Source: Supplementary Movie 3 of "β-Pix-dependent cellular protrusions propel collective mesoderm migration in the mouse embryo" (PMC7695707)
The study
The authors ask what β-Pix (Arhgef7), a guanine nucleotide exchange factor for Rac1 and Cdc42, does in mesoderm cells of the early mouse embryo. They compare wild-type cells with cells lacking β-Pix, in live embryos and in cultured explants.

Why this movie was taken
It is the wild-type reference for the explant experiments, in which cells can be seen more clearly than in the embryo. Mesodermal wings were dissected from E7.5 wild-type embryos and plated on fibronectin-coated glass. Single panel, phase contrast, no fluorescent marker. One frame every 5 min for 4 h (48 frames); no clock or scale bar is printed. The field shows the edge of the explant and the free substrate beyond it. The coloured lines are overlaid migration tracks of individual cells; they are already drawn in full in the first frame, so they are not structures in the culture. The meaning of the individual colours is not stated.

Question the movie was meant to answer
How do wild-type mesoderm cells at the edge of an explant move over time, relative to the free substrate and to their neighbours?

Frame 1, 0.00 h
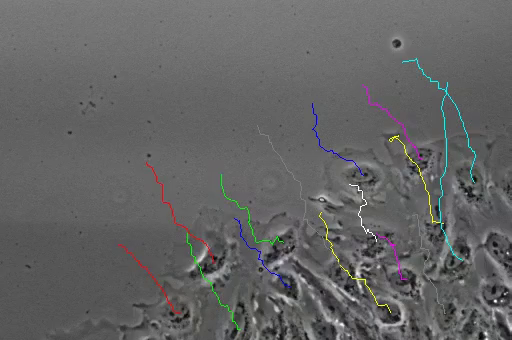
These are mesoderm cells that in the embryo have left the epiblast through the primitive streak by an epithelial-to-mesenchymal transition and migrate as a loose population between epiblast and visceral endoderm. On fibronectin, such cells are known to grip through integrins, extend lamellipodia by Rac1- and Arp2/3-driven actin assembly, and use myosin contraction to bring the cell body and rear forward. Cdc42 helps set polarity, and β-Pix, which activates both GTPases, can act at integrin adhesions. This explant has β-Pix, so it shows the normal behaviour: whether cells hold direction toward free substrate, and whether they stay with their neighbours while doing so.

The explant is already attached and spreading. Edge cells extend broad, thin lamellae onto the bare fibronectin, with the thicker, granule-rich region around the nucleus set behind, so many are already front-rear polarised. Behind them, cells are more crowded and several are elongated roughly toward the edge, while thin sheets and gaps between bodies suggest a loosely connected mesenchyme rather than a sealed epithelium. Between two front cells lies a small phase-bright body with dark strands, only about a third the length of a nuclear region, so it is probably a raised fold or process rather than a cell. The pre-drawn tracks foretell mostly outward travel, including from rows behind the edge; the movement itself has yet to be seen.

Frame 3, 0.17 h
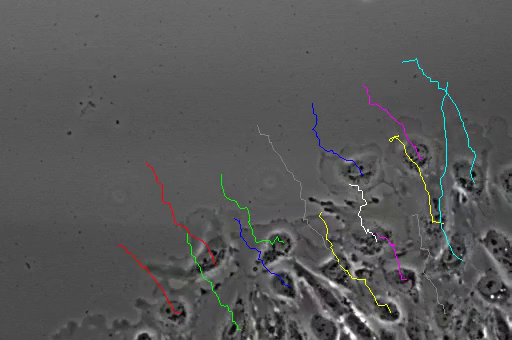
Protrusion is running ahead of cell-body movement in most front cells. In these ten minutes they reshape their lamellae readily, while most of their nuclei and granule-rich regions creep only slightly along the first part of their tracks. The foremost cells send broad, thin lobes farther onto bare fibronectin, and a cell lower on the margin extends a flat sheet sideways along the edge. This fits the usual sequence in which actin assembly, probably Rac1- and Arp2/3-driven, pushes the membrane out before new adhesions and contraction bring the body up. The front cell toward the right margin is already further on, its body moving outward by roughly a third of its length.

The margin does not advance evenly: some lobes extend while others fold, so individual cells seem to probe on their own, yet neighbours keep their order. The rows behind are active too. A second-row cell edges outward toward a gap between front cells. Deeper in, a flat, spindle-shaped cell thickens between two bright flanks with a dark process at its outer end. It is probably pulling its body up by contraction, as in strong rear retraction or mitotic entry.

The small bright body at the margin has become dark, thin strands, as expected of a raised fold or process.

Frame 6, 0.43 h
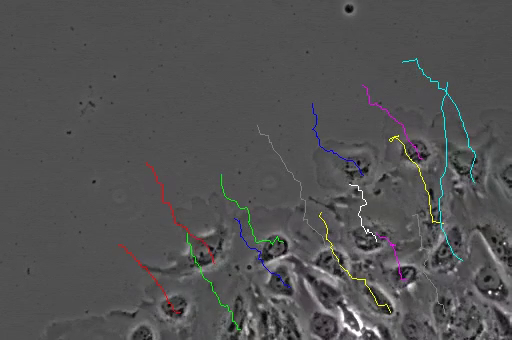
A cell in the crowded rows behind the edge has probably divided. The spindle-shaped cell that had thickened between bright flanks shortens over fifteen minutes, then becomes two bright-rimmed bodies meeting at a narrow neck along its former long axis. Mitotic contraction followed by cytokinesis best explains this, though the inner body is cut by the edge of the field and no chromosomes are visible. Adjacent cells stay spread.

More cell bodies now follow their lamellae, in the front row and behind it. The front cell toward the right margin brings its nuclear region farther outward while the bright, thick material behind it thins, which probably reflects rear adhesion release and myosin-driven retraction. The leftmost advanced cell shifts its body outward beneath a widening lamella, and the foremost cells extend their sheets farther than their bodies move. Several second- and third-row cells have by now moved about as far as most leaders since the start, roughly a third to a half of a nuclear-region length.

Advance is uneven: a neighbouring edge cell keeps its body almost in place. Along the lower margin, a ragged edge becomes a smoother, broader sheet, suggesting that separate small protrusions have merged into steadier spreading. The dark strands between the front cells shorten and thin. Neighbour order holds, but whether the thin sheets between cells are junctions or overlapping lamellae cannot be told here.

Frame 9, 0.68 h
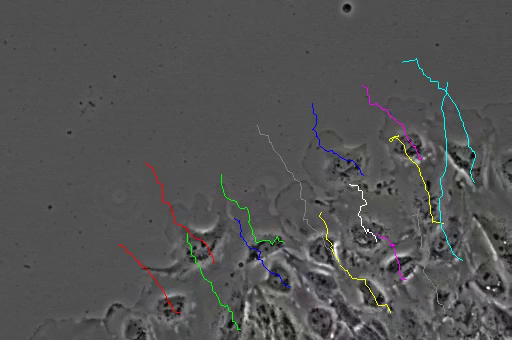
Followers are crawling alongside the leaders, each with its own protrusion, so leaders do not appear simply to drag a passive sheet. A second-row cell pushes a rounded lamella into the gap between two front cells, and its body follows, ending with a bright, thick rear edge. Another, deeper cell shifts outward and loses its compact rounded shape. Both probably build their own traction.

The pair left by the deep division loses its glare within ten minutes and flattens, with one bright spot remaining between the two bodies, perhaps a midbody or a thickened contact. Respreading strengthens the case for completed cytokinesis.

Two foremost cells advance their bodies steadily beneath widening lamellae. The front cell toward the right margin instead narrows while a bright band builds along its side and rear as its lamella widens ahead, so the earlier rear release was probably one step in a repeating cycle. One left-hand edge cell flattens and slides sideways, showing that direction is not yet uniform.

Behind one leader, dark strands give way to rounded spots, possibly folded membrane or vesicles where lamellae overlap; phase contrast cannot decide. Neighbour order still holds.

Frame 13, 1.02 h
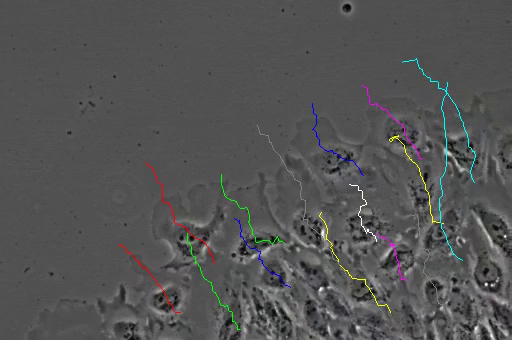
A follower is becoming an edge cell by its own crawling. The second-row cell that had entered the gap between two front cells pushes its lamella out to the free margin beside the foremost cell, and its nuclear region moves up behind. Its bright, thick rear edge shrinks to a spot, consistent with trailing adhesions releasing and the cell flattening. Another cell further back also loses its thick rim and spreads, but its body advances little, so spreading and net travel remain separable.

The foremost cell widens its lamella while its body moves outward. The rounded spots behind it disappear, favouring transient folds or tail remnants over stable vesicles. A left-hand edge cell shortens a long side process as its front sheet spreads, probably concentrating traction outward. Its flattened neighbour still slides sideways beneath a growing outward lamella, so body direction can lag protrusion direction. The lower margin becomes scalloped and develops dark folds, probably ruffles, correcting my view that it had settled into smoother spreading.

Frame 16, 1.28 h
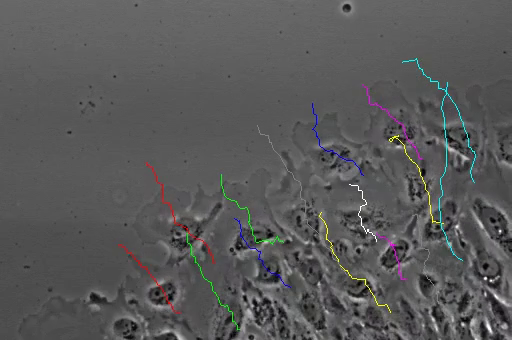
Cells are spreading and shortening their rears in different phases rather than in step. One foremost cell pushes its lamella well outward while its nuclear region barely moves. Its nearest leading neighbour adds only small lobes and folds, so it is probably probing more than gaining ground. The front cell toward the right margin brings its body and bright rear edge outward together, fitting another contraction step after protrusion.

Behind them, the newly arrived edge cell loses its last bright rear spot and flattens as it edges forward. One follower spreads until its granules scatter, whereas the next cell inward rounds up, loses its bright edge and shifts outward. Neighbours at similar depth therefore set their own shape and adhesion cycles, with no sign of a wave through a coupled sheet.

The left-hand edge cell widens its outward lamella yet keeps a tapering process beside its neighbour, probably a lingering attachment. Along the lower margin, a dark projection condenses into a fold as the sheet spreads sideways.

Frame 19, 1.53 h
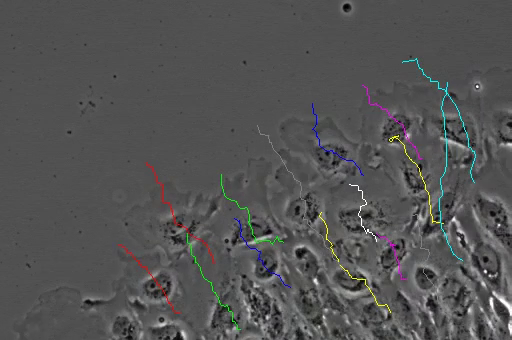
Tension at the rear is now visible in two leaders. Behind the front cell near the right margin, the crumpled bright edge straightens into a taut line as its body moves outward and its lamella spreads into a wide sheet. The leader farther back on the margin, whose body had gained little ground outward, builds a similar line without much travel. Both probably reflect myosin-driven contraction pulling against adhesions: the first rear gives way, the second mostly holds.

A different contraction begins deep in the explant near the right border of the field. A tapered cell there thickens over ten minutes into a wedge with intensely bright flanks, while its outer tip stays drawn out toward the edge. Having seen one deep cell do this before dividing, I take mitotic entry as likely, though no division is visible yet.

The neighbouring leader that seemed only to probe replaces its lobed front with a broad, rounded lamella, though its body lags. Followers keep crawling: one narrows and advances behind the foremost cell, and a deeper one stretches a streaked process outward. The cell nearest the lower margin also shifts its body toward free substrate, while the adjoining sheet pushes outward and its dark fold flattens. Leaders' lamellae now abut or overlap, yet bodies still move out of step.

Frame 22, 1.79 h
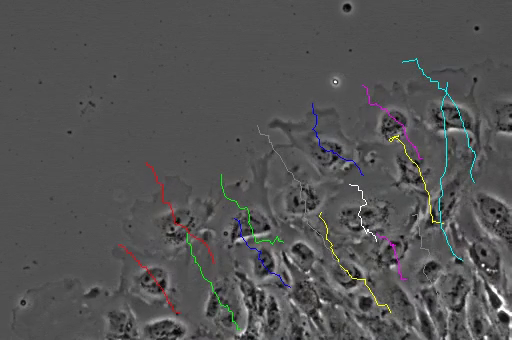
A second deep cell has very probably divided. The wedge-shaped cell near the right border shortens into an oval body with a continuous bright rim, and within the next five minutes becomes two dark bodies separated by a bright cleft that runs across its former long axis. The outer daughter is already tapered toward the edge while the inner one is compact. As in the first division, nearby cells stay spread.

Strong protrusion does not guarantee lasting advance. The leader that had replaced its lobed front with a broad lamella now draws part of that sheet into a thick, dark, sideways arm, while its body moves only a little. New adhesions there probably failed to hold, so the membrane folded back, though ruffling over a still-attached sheet could look similar.

The front cell near the right margin converts contraction into travel more fully: its body keeps moving outward and its taut rear edge comes up with it, even as folds appear in its lamella. The leader farther back on the margin keeps its bright rear line and gains little, so its rear still seems to hold. The newer edge cell between the leaders carries its body steadily outward behind a reshaped front. Deeper in, one rounded cell shifts outward and loses its bright rim, and the lower-margin cell also creeps toward free substrate.

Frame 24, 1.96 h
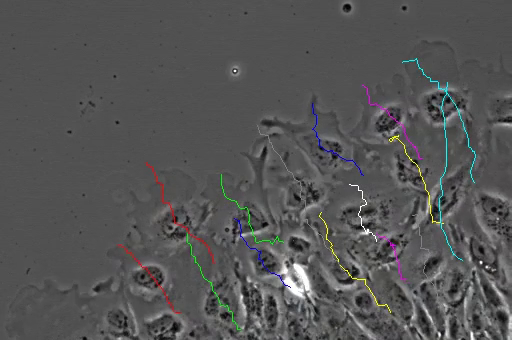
A third cell in the crowded rows behind the leaders has abruptly lost its spread shape. Flat and granular at the start, it contracts within one five-minute step into a thick, intensely phase-bright body with frayed edges, then becomes more compact while thin strands still run backward from it. These are probably retraction fibres, left where adhesions persist as cortical actomyosin pulls the cell up. The two earlier divisions began with similar bright contraction, so mitotic rounding is the likeliest cause, but no chromosomes or daughters are visible, and sudden detachment or early death remains possible. Its neighbours stay spread, so the contraction is local. The pair near the right border meanwhile loses most of its glare and flattens.

The front cell near the right margin completes another cycle: its taut, bright rear edge disappears, its body moves outward, and a large rounded lamella swells ahead, as if rear release and new protrusion now coincide. The leader with the dark sideways arm keeps it and draws another narrow point forward, while the newer edge cell beside it gathers part of its front into a dark ridge. Both gain little ground, which supports protrusion failing without firm adhesion.

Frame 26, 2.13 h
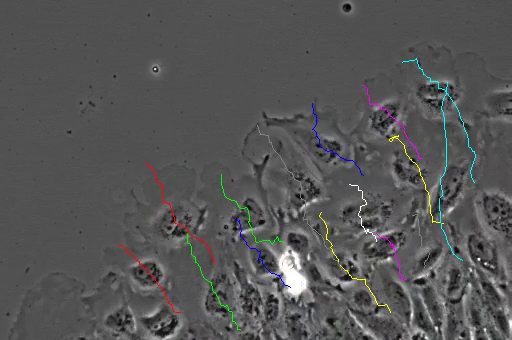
The third contracting cell is probably in mitosis, with its daughters perhaps beginning to separate. It first tightens into a smooth, bright sphere, with strands still anchored to the substrate behind it, then within five minutes becomes two touching, bright lobes. Cytokinesis would explain this, since known mitotic cells keep retraction fibres that guide respreading [PMC7614879]. Rounding began only about 15 minutes earlier, but the two previous deep divisions in this field were about as quick. The lobes are unequal, so a large bleb from a dying cell is still possible; two respreading daughters would settle it. Its neighbours neither round up nor rush into the space it vacated.

At the margin, the front cell near the right keeps carrying its body outward while its single rounded lamella divides into broad lobes. The newer edge cell swells a rounded lobe past its dark ridge and builds a bright, taut rear edge, so its front has recovered and contraction has probably begun. The left-hand edge cell loses its bright rear line, shifts outward and extends a new lobe. The neighbouring leader's sideways arm thins and its forward point withdraws, again with little gain.

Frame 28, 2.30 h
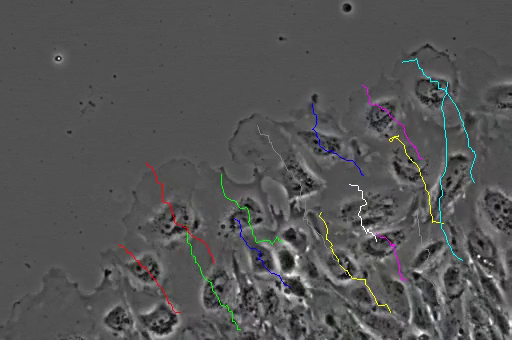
The third dividing cell has very probably completed mitosis. Its bright mass resolves within five minutes into two similarly sized, dark-centred bodies joined at a narrow neck, and both then lose most of their glare. The lower one flattens with irregular edges while the upper stays rounder, so respreading is under way but unequal. This makes a dying cell's bleb unlikely, though a midbody is not resolved. Spread neighbours still surround the pair without obvious disruption.

The newer edge cell now turns tension into travel: its straight rear edge frays, probably as adhesions release, then its granular body moves outward and narrows behind a larger, rounded lamella whose dark ridge has gone. The neighbouring leader withdraws its sideways arm, leaving one small dark tip, while its body elongates and edges forward. Clearing this failed protrusion may help it repolarise. The front cell near the right also advances, but its leading edge darkens, suggesting ruffling. A fold forms along the lower margin as well.

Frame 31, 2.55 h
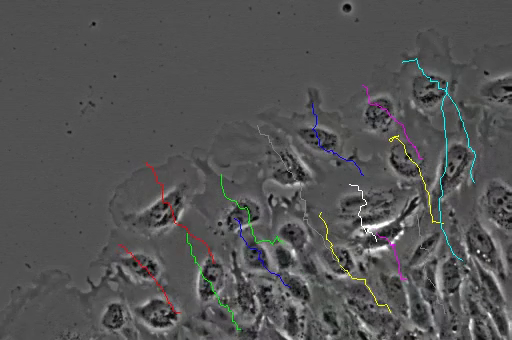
A fourth cell behind the leaders is now contracting much as the earlier dividing cells did. It is still flat when a thin bright border appears along its outward side; within the next five minutes it thickens and glares on both flanks while a dark, branched process stays stretched sideways from it. Cortical actomyosin is probably pulling the body up against lingering adhesions. Mitotic entry is likely by comparison with those cells, but it has not become a sphere, so strong retraction alone could still explain it.

The third division's pair loses its remaining glare, flattens and separates. Two respreading bodies strengthen the case for completed division, returning both daughters to the adherent population.

Among leaders, the large left-hand cell balloons its lamella while its granular body narrows obliquely against a taut, bright rear, so contraction is building as protrusion continues. The newer edge cell spreads farther and brings its body along. The front cell near the right replaces its ruffled edge with a narrow outward lobe but gains little body distance.

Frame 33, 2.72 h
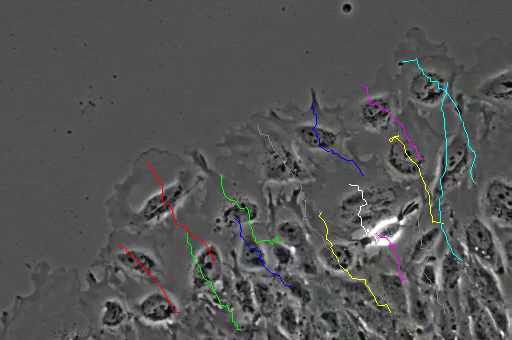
The fourth contracting cell is pulling itself up further, and mitotic entry is now more likely than a brief rear retraction. Over ten minutes its scattered bright edges join into continuous thick flanks around a shorter, lens-shaped body, so cortical tension is probably rising while the cell gains height. Its branched process splits into separate dark strands at one end and a tapered strand remains at the other, fitting adhesions that hold while the body withdraws. It is not yet a sphere, and no chromosomes are resolved. The flat cell touching it stays spread, so contraction again remains local.

The probable daughters of the third division stay attached. The one deeper in the explant is flatter, drawn out and granular, while the one nearer the edge is still compact and keeps a bright spot on its rim.

Leaders mostly reshape. The large left-hand cell narrows into an oblique spindle as its lamella and body edge outward. The newer edge cell flattens and its bright side rim fades, but its rounded front breaks into dark folds, probably ruffling or partial retraction, while strands still tether its rear. The front cell near the right extends its lobe slightly without clear body travel.

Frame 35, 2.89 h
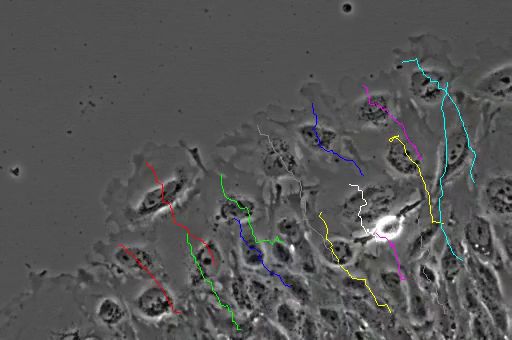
The fourth contracting cell has now rounded up, which makes mitotic entry the best explanation. Its lens-shaped body shortens into a nearly spherical one with a continuous bright rim, while the branched process at one end gathers into a single thin strand and the opposite strand also narrows. Rising cortical tension is probably pulling the body free of most adhesions, leaving retraction fibres that mark its former spread axis. No chromosomes or furrow are visible, so division is not established. The flat cell beside it stays spread.

At the margin, the newer edge cell edges outward and flattens as its bright side rim fades further, but a fringe of dark strands still tethers its rear, so release there is incomplete. Its folded front opens into flatter lobes, so that folding was temporary. The neighbouring leader turns its narrow dark tip into a small, rounded lobe, so a withdrawn protrusion can restart at the same site. The front cell near the right loses its narrow lobe but spreads a broader, notched edge sideways, with little body travel.

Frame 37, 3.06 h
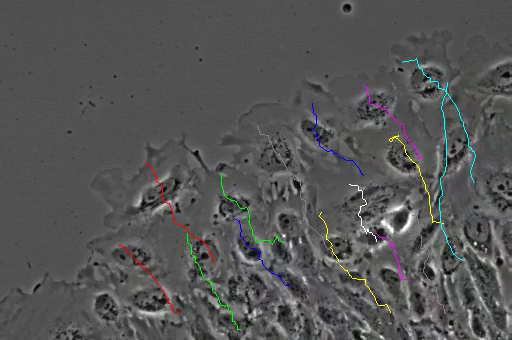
The fourth rounded cell divides, confirming the mitosis I had inferred. Its bright sphere becomes two touching, phase-bright lobes within five minutes, arranged along the line of its retained strands. Five minutes later, two dark-centred bodies have separated along that line. In other cultured cells, retraction fibres help orient the spindle and guide daughters back to the mother's footprint [PMC7614879]; this geometry fits that, as does the alignment of the three earlier pairs roughly with their mothers' long axes, although no spindle is visible. The lower daughter already looks flat, while the other keeps a bright, angular rim and its strand fades, so respreading is again unequal. Adjacent cells remain spread, so the explant accommodates division without a visible break in its organisation.

At the margin, the large left-hand cell spreads its lamella sideways and draws out a pointed front, while its bright rear line breaks up. Its body moves only slightly, suggesting rear release without much travel yet. A nearby edge cell smooths its scalloped front into a broad, rounded sheet, whereas the restarted lobe on the next leader becomes an angular, folded flap, so protrusion there remains unstable.

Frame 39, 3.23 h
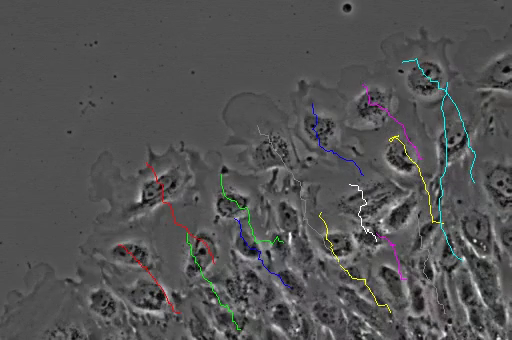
The newly divided cell is returning to the crawling population. Within five minutes its brighter daughter loses most of its glare and flattens into an oblique, granular oval, then thins further, keeping a bright edge mainly on the side facing its sister. Cortical tension is probably falling as integrin adhesions re-form and the cell spreads. The other daughter stays low and attached, and neither has yet made a clear outward step.

At the margin, the edge cell that had smoothed its scalloped front now swells a large, rounded lamella over bare fibronectin, while its nuclear region shifts only slightly, so protrusion again runs well ahead of traction. The next leader gathers its angular flap into a dark point, then extends a thin sheet around it as its body broadens; its protrusion is folding and restarting rather than being abandoned. The large left-hand cell loses its long dark process toward its neighbour, leaving a dark remnant there, and its body edges outward, probably after a lateral adhesion released.

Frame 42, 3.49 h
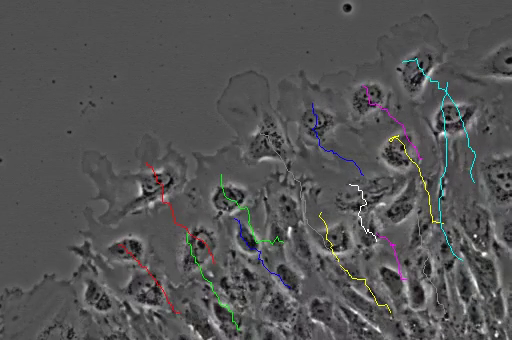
A follower completes one of the clearest contraction-and-release steps so far, well behind the free edge. The cell behind the front cell near the right margin starts elongated toward the edge. Its rear brightens, straightens into a taut line across the body, and then moves outward as the cell shortens into a broad, sideways-oriented shape. Myosin contraction is probably pulling the rear off its adhesions, since faint parallel streaks, probably retraction fibres, remain where it lay. Its travel closes the distance to the front cell, supporting self-driven crawling among followers. That front cell spreads a large rounded lamella outward while its body narrows against a new bright rear edge, so contraction there is only building.

The edge cell with the rounded lamella pushes it farther and now brings its granular nuclear region outward in a narrower, roughly triangular body, so traction is catching up with protrusion. Beside the large left-hand cell, the dark remnant at its neighbour's front disappears as a thin sheet spreads there. Along the lower margin, a front crumples into dark, jagged folds, probably a failed protrusion.

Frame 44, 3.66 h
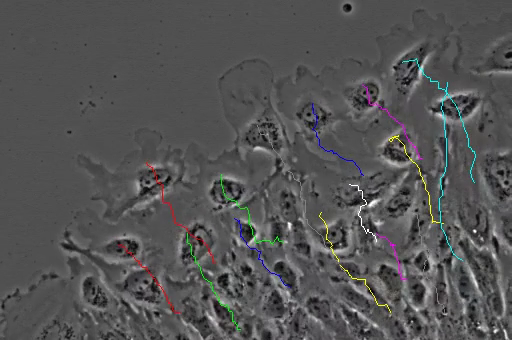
The follower behind the front cell keeps travelling after its rear release, still on its own traction. Its body moves steadily outward while flattening into a lens lying across the direction of travel, and parallel streaks, probably retraction fibres, still mark the ground it left. A long axis across the path shows that body elongation alone does not report heading.

The front cell's contraction peaks: its rear edge brightens into a long straight line, then weakens as the body slides sideways along the margin rather than straight out. Its rounded lamella breaks into lobes, so its protrusion is less focused and it may be turning.

The edge cell with the rounded lamella extends it farther, and its triangular body broadens against a new, curved bright rear; strands still run behind it, so tension has probably built without full release. The large left-hand cell loses its remaining bright rear spots and flattens. Along the lower margin, the jagged folds condense into a thick, branched dark arm, supporting a failed protrusion.

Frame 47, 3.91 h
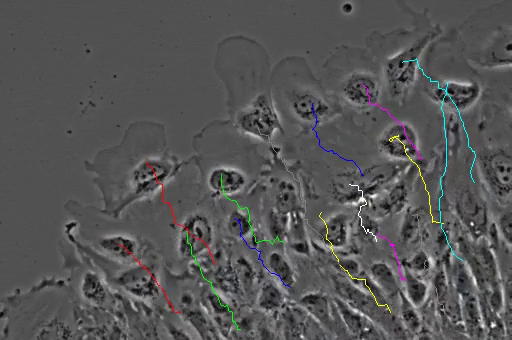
Several edge cells renew protrusion together: ragged or scalloped fronts give way to broad, rounded lamellae, probably as branched actin assembly resumes over firmer adhesions. The large left-hand cell fills out a wide fan, and the leader beside the cell with the rounded lamella first makes a pointed front, then a smooth lobe, while its body moves outward. The cell with the rounded lamella extends it farther and brings its narrowing body forward as its rear strands shrink to a dark remnant, so its built-up tension is now partly released.

The front cell near the right instead gathers part of its sheet into a long, tapered arm. The follower behind it advances and appears to push a rounded lamella into the gap beside it, though overlap is possible.

At the end of recording, bodies lie near the outward ends of most tracks. Wild-type cells have thus moved persistently toward free substrate, each on its own cycle, with followers joining the edge while neighbours largely stay together.

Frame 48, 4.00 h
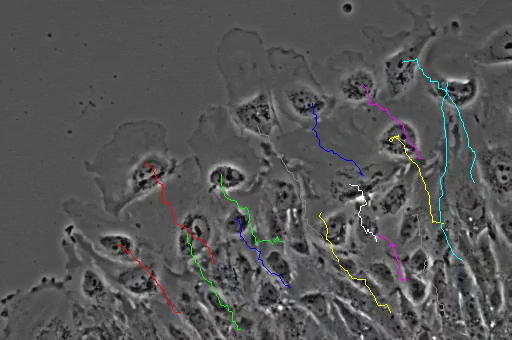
The cell with the large rounded lamella now releases more of the tension it had built. The bright rims along its rear and side fade, its body flattens and edges outward, and the dark remnant behind it broadens into a short chain of fragments, probably membrane and adhesions left by the detaching tail. Its lamella lengthens and narrows at the same time, so protrusion continues through release.

The leader beside it also gains ground, but its smooth lobe has become notched and dark-edged, probably ruffling. The renewed protrusion I described was therefore shared only briefly, fitting cells that cycle independently. The next leader toward the left pushes its lamella clearly outward while its body barely moves.

The recording ends with edge cells still migrating. This field supports persistent, individually powered outward movement with neighbours staying close; it cannot show which steps need β-Pix without the mutant comparison.

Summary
Mesoderm cells crawl onto fibronectin by extending broad lamellae, probably through Rac1- and Arp2/3-driven actin assembly. Contraction and rear release then bring the granule-rich bodies forward. At 0 h the edge cells were already polarised. In most front cells lamellae led for the first ten minutes; by 0.43 h bodies were moving in the front row and in the rows behind it, over similar distances. By about 1.0–1.3 h one follower had become an edge cell. From about 1.5 h, taut bright rears formed and released at different times in different cells, while some protrusions folded back and restarted. Four cells behind the leaders contracted or rounded up and produced pairs, at about 0.4, 1.8, 2.1–2.3 and 3.0 h, each within about 15–25 min; the pairs at least partly respread and their neighbours stayed flat. A follower near the right margin shortened and released its rear at about 3.5 h, then kept travelling. By 4.00 h the margin had advanced by several cell-body lengths in most places, and cells were still migrating.

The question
Wild-type edge cells move persistently toward free substrate, with pauses and sideways steps but little sustained reversal; three fully traced tracks have net displacements of 88–93% of their path length. Their neighbours also crawl from the start, each on its own cycle, staying close while sometimes changing places. Comparing 0.00 with 4.00 h shows bodies at or near the outward ends of most tracks; 1.28 and 2.30 h show a follower entering the front row and advancing between leaders; 3.06 h shows neighbours at different stages of the crawling cycle. The movie answers the question clearly for this field. It answers only partly how cells influence one another, since phase contrast cannot separate junctions from overlapping lamellae. It cannot by itself show what β-Pix contributes; the paper's matching mutant explant shows looping, crossing tracks.

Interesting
First, a follower near the right margin travelled farther than the front cell ahead of it, which had turned sideways. Freed space or contact cues may help followers advance. I am confident of the movement, not the cause. Ablating or photo-immobilising the front cell, with labelled membranes, would test this.

Second, four cells behind the edge divided without visibly disturbing their neighbours, and each pair lay roughly along its mother's former long axis; in the clearest case the daughters separated along the retained strands. Adhesion memory may orient division, as retraction fibres do in other cultured cells [PMC7614879]. Division is very likely in all four, though the first lies partly outside the field, and four axes are few. Imaging H2B, tubulin and integrin, then cutting the strands with a laser, would test it.

Third, one leader's lobe folded, withdrew and restarted at nearly the same site (1.8–3.2 h). Local polarity signals may outlast a failed adhesion. This is tentative; ruffling could look similar. Rac1 or Cdc42 biosensors with paxillin imaging would test it, and repeating this in β-Pix mutant cells would show whether β-Pix matters.

